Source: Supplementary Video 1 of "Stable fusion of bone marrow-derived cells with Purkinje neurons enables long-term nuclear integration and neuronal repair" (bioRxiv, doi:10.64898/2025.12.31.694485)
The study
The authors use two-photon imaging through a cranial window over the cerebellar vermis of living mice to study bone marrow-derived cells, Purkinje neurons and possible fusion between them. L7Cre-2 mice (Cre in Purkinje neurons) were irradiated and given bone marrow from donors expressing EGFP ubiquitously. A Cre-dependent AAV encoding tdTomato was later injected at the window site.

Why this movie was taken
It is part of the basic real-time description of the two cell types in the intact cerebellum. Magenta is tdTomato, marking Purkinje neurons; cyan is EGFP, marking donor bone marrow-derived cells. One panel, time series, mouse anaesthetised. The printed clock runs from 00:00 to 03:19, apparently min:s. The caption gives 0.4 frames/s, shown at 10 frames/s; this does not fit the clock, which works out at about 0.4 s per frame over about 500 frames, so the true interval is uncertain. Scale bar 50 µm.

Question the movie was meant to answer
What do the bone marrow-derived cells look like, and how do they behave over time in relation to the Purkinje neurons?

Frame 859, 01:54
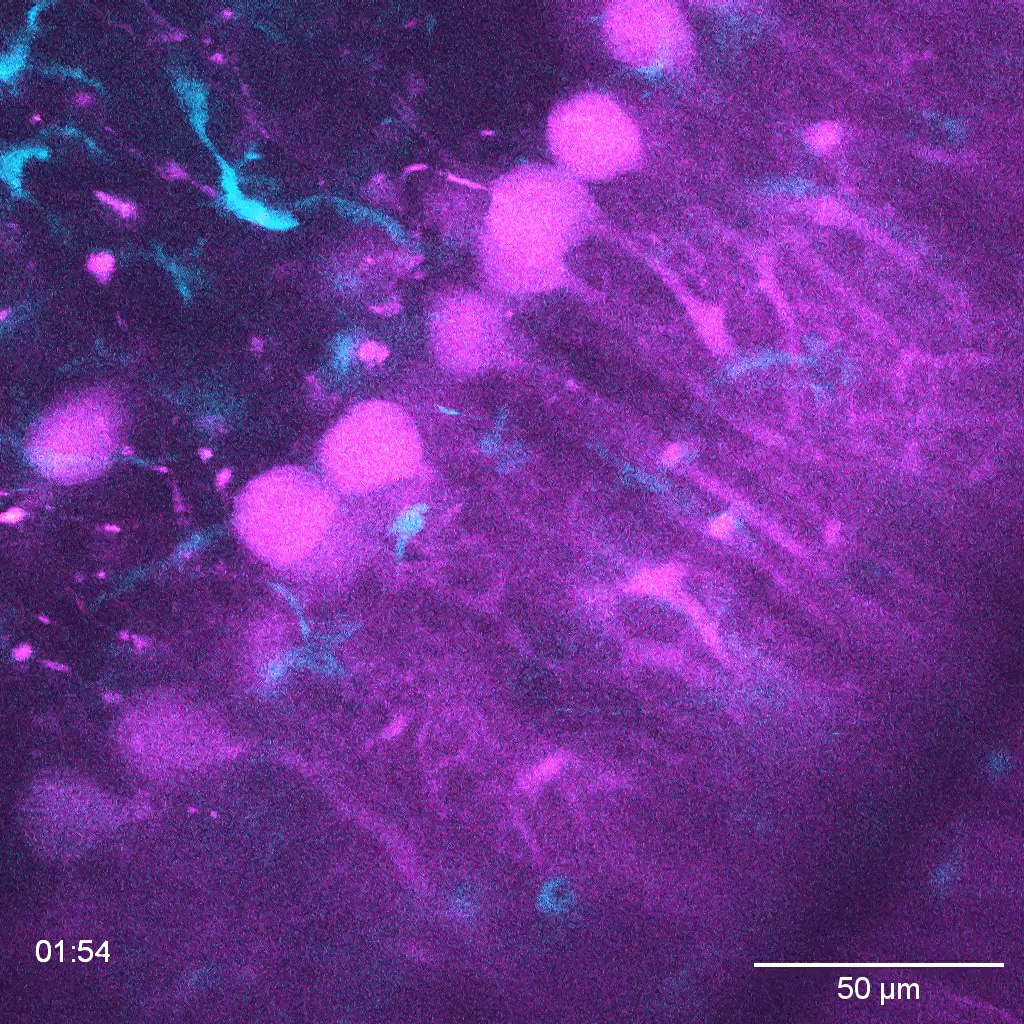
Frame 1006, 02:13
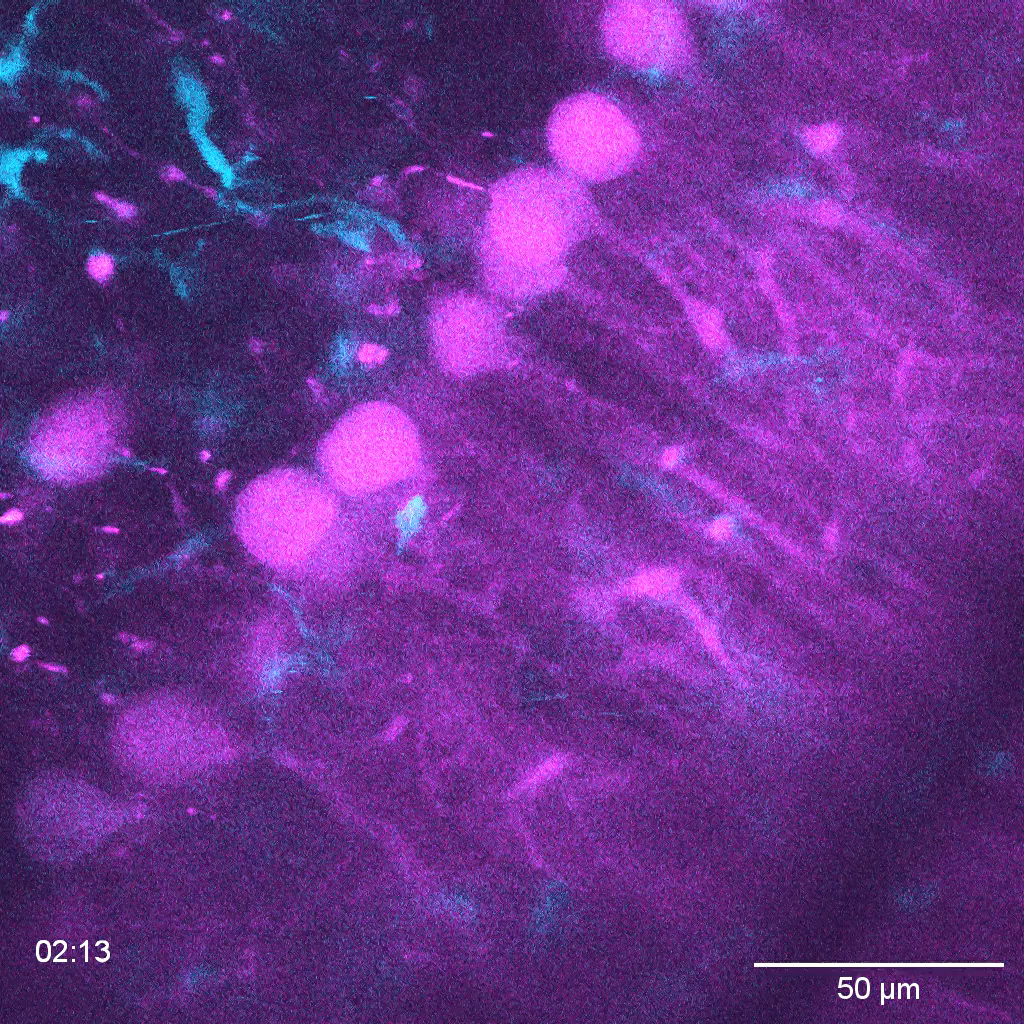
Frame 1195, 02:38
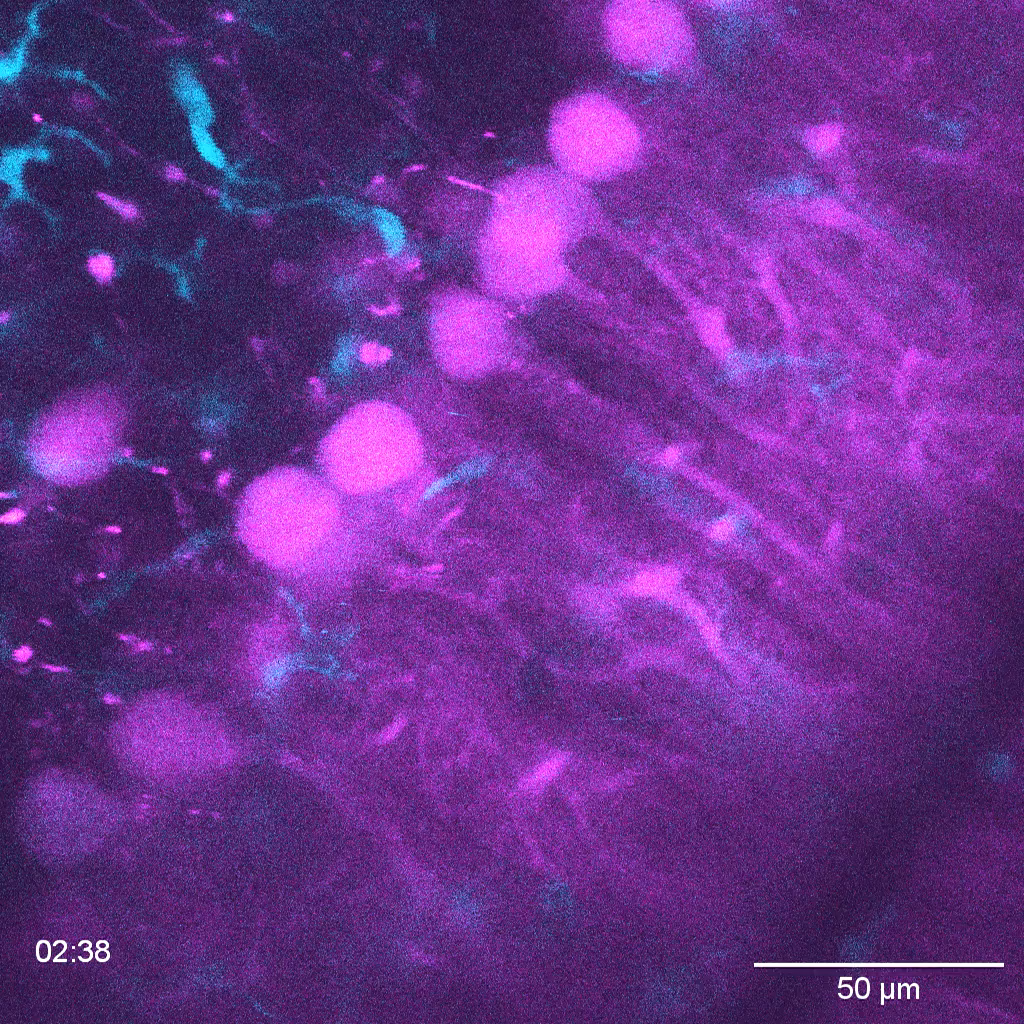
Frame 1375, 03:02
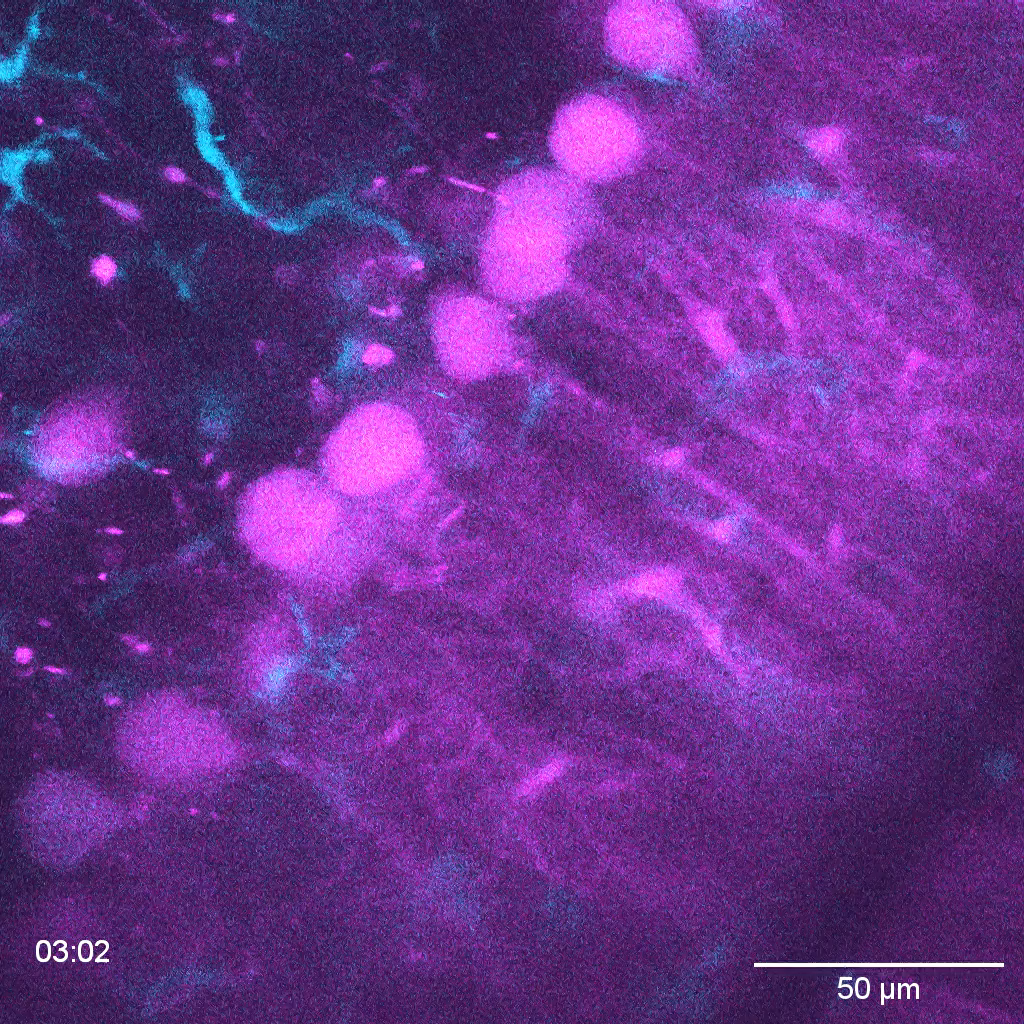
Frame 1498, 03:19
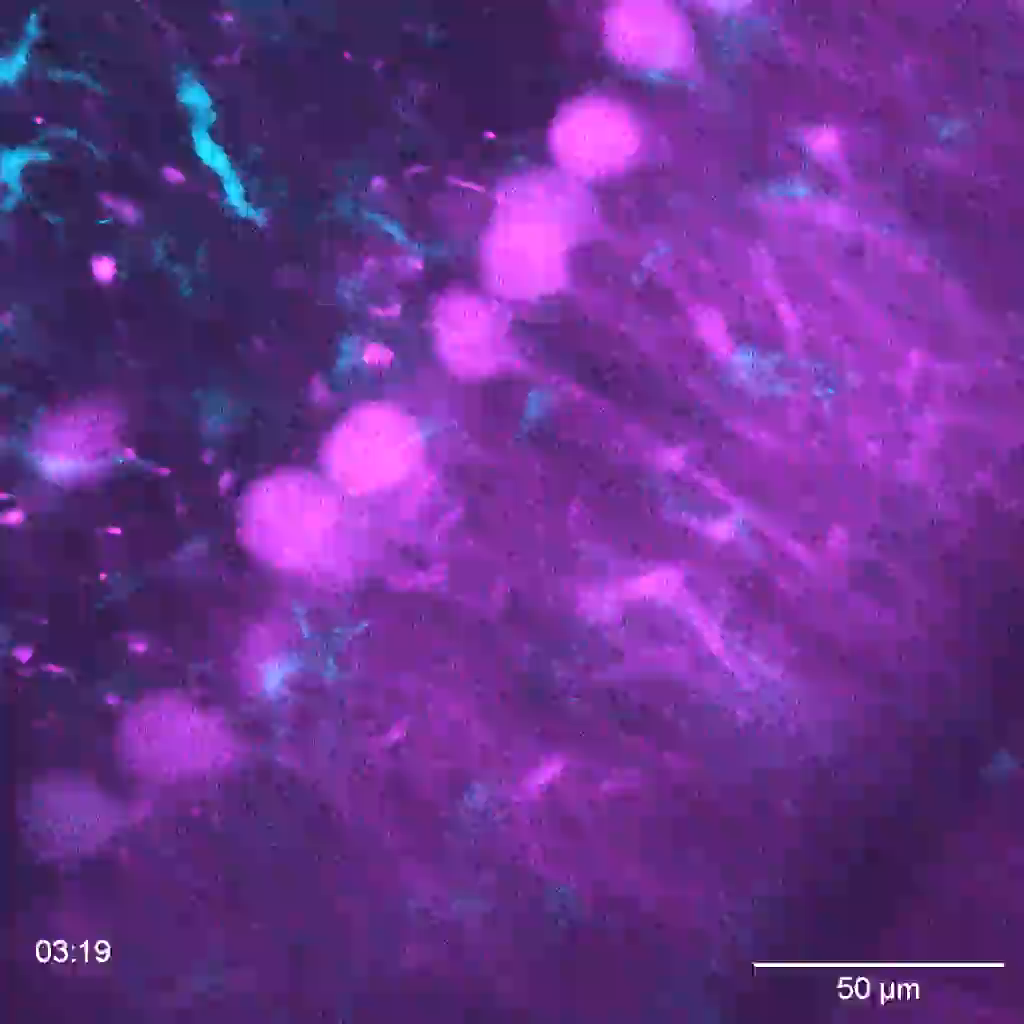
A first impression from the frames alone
Fast EGFP streaks appear only after the stalled cell leaves the junction, as if a leukocyte plug had cleared. In the sampled close-ups up to frame 899, while the EGFP body sits at the junction, I see no thin streaks on the approach to it; passing cells there are thick, moulded and sometimes slow (the one at 00:41-00:48 rounded up for about 2 s). After the body detaches (by frame 941), thin streaks recur on the approach or in the slender process (941, 984, 1006, 1070, 1284, 1412), plus a short bright body at 1155. Leukocytes are known to stall transiently in brain capillaries and slow flow. The inference is a transient partial plug followed by faster flow. Caveats: the streaks run a few µm beside the first crawler's path, so they may belong to a neighbouring vessel, and focal drift grows over the same period and could have brought that vessel into plane.

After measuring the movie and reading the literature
Fast capillary streaks occur with or without blockage
In one movie, thin green streaks, most likely donor blood cells or platelets moving too fast for the scanner, cross a small vessel throughout: in 17% of frames while a slow cell occupies the junction and in 16% while it does not, so the movie does not show a blockage being cleared.

What cannot be tested comes first: there is no plasma dye, red-cell flux or depth reference, and this is one vessel in one movie.

The claim was that thin EGFP streaks appear on the vessel beside the branched cell only after a body at the junction lets go, as if a leukocyte plug had cleared. The release is real, at about frames 913-940. The streak pattern is not.

Residual maps draw one track left of the junction, used by both thick bodies and thin streaks. A kymograph shows streaks from the first seconds to the last, and raw frames show them plainly before release at 13, 238, 391, 541, 601, 646, 664, 712 and 799. The slender process also carries them early, at 40, 235 and 499.

Thin streaks occur in 43 of 304 frames before 913 and 39 of 196 after (p=0.11), or 28 and 21 at a stricter threshold (p=0.65). Shifted control regions give none. By occupancy of the foot position the rates are 24 of 141 occupied and 58 of 359 clear (p=0.79), and none of 15 variants of this test shows a difference. Equal windows on either side of the release give 23 of 131 and 22 of 131.

Against this reading, dropping codec-blurred frames leaves a late excess, 28 of 210 against 27 of 120 (p=0.045). It does not follow occupancy and is absent in the matched windows; depth drift could cause it. Streak slope, a weak speed proxy with few streaks, does not change, and the longest streaks are commoner before release (12 of 44 against 3 of 42).

The direction also seems misread. In both displacements followed, a body at the junction is next seen far left (1150-1153, 1288-1291). If that is typical, the 'approach' is downstream, and streaks there during occupancy argue against a plug on this path.

The error has a simple source: of the 27 pre-release frames supplied to the first stage, none held a detected streak on this track. The ordinary reading is EGFP+ blood elements crossing a perfused capillary throughout. Cell identity, and whether the body is a luminal leukocyte or a foot of an extravascular macrophage, remain inferred.

The paper reports motile cells contacting Purkinje neurons, not flow or stalls. Brief capillary stalls are well known in cortex and leukocyte plugging is an established idea. Videos 2 and 3 offered no usable test. The finding should be dropped.

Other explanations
1. Transient partial plug cleared near 913-930: about 3%. For: late excess in sharp frames, p=0.045. Against: streaks present on the left track while the body is present (23/131 frames), 22/131 in the matched window after, no occupancy effect in 15 comparisons, unchanged slope, fewer long streaks afterwards.
2. Focal drift producing the onset: about 5%; there is no onset to explain, but depth drift (unmeasured) may cause the late excess and shorter visible streaks.
3. Separate neighbouring vessel: about 30% for the first slow crawler only (frames 1-130), whose path lies about 10 px (4-5 um) from the streak track. Other thick bodies use the streak track.
4. Scanner or codec artefact: below 2%; controls near zero.
5. The body is a foot of an extravascular macrophage beside the capillary, not a luminal leukocyte: about 50%. It extends and retracts repeatedly and looks continuous with the branched cell. Undecidable without plasma dye.

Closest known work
Nearest opened: PMC10495839 (passages), Bessel two-photon detection of brief capillary stalls in mouse cortex, most under 8 s; adhering neutrophils suggested as a cause of longer stalls. Same: transient stalls in brain capillaries. Differs: labelled vasculature and real stalls, not shown here. Nothing is left as new.
PMC8962364 (passages): pericyte loss raises capillary stalling through leukocyte-endothelial interaction. Same: leukocyte plugging idea. Differs: disease model, OCT angiography.
PMC9022085 and PMC3684769 (abstract openings only): blood velocity from streak angle in line scans; same principle, different acquisition.
PMC5954067 (abstract opening only): Purkinje fusion with bone marrow-derived cells.
PMC6501506 (Erdener, capillary stalls): tried, not in the open collection.

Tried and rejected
First detector with looser size limit: thin 75/304 before, 53/196 after, p=0.60; same conclusion, more noise. Streak counts in Videos 2 and 3: inspected hits were cell edges. Absolute velocity: dropped, frame interval and scan dead time uncertain. Depth drift: no z reference. My earlier single occupancy cut-off (110) put the 1350-1420 foot extension in 'clear'; repeated at 60, 80, 95, 110 and 125 with the same result.

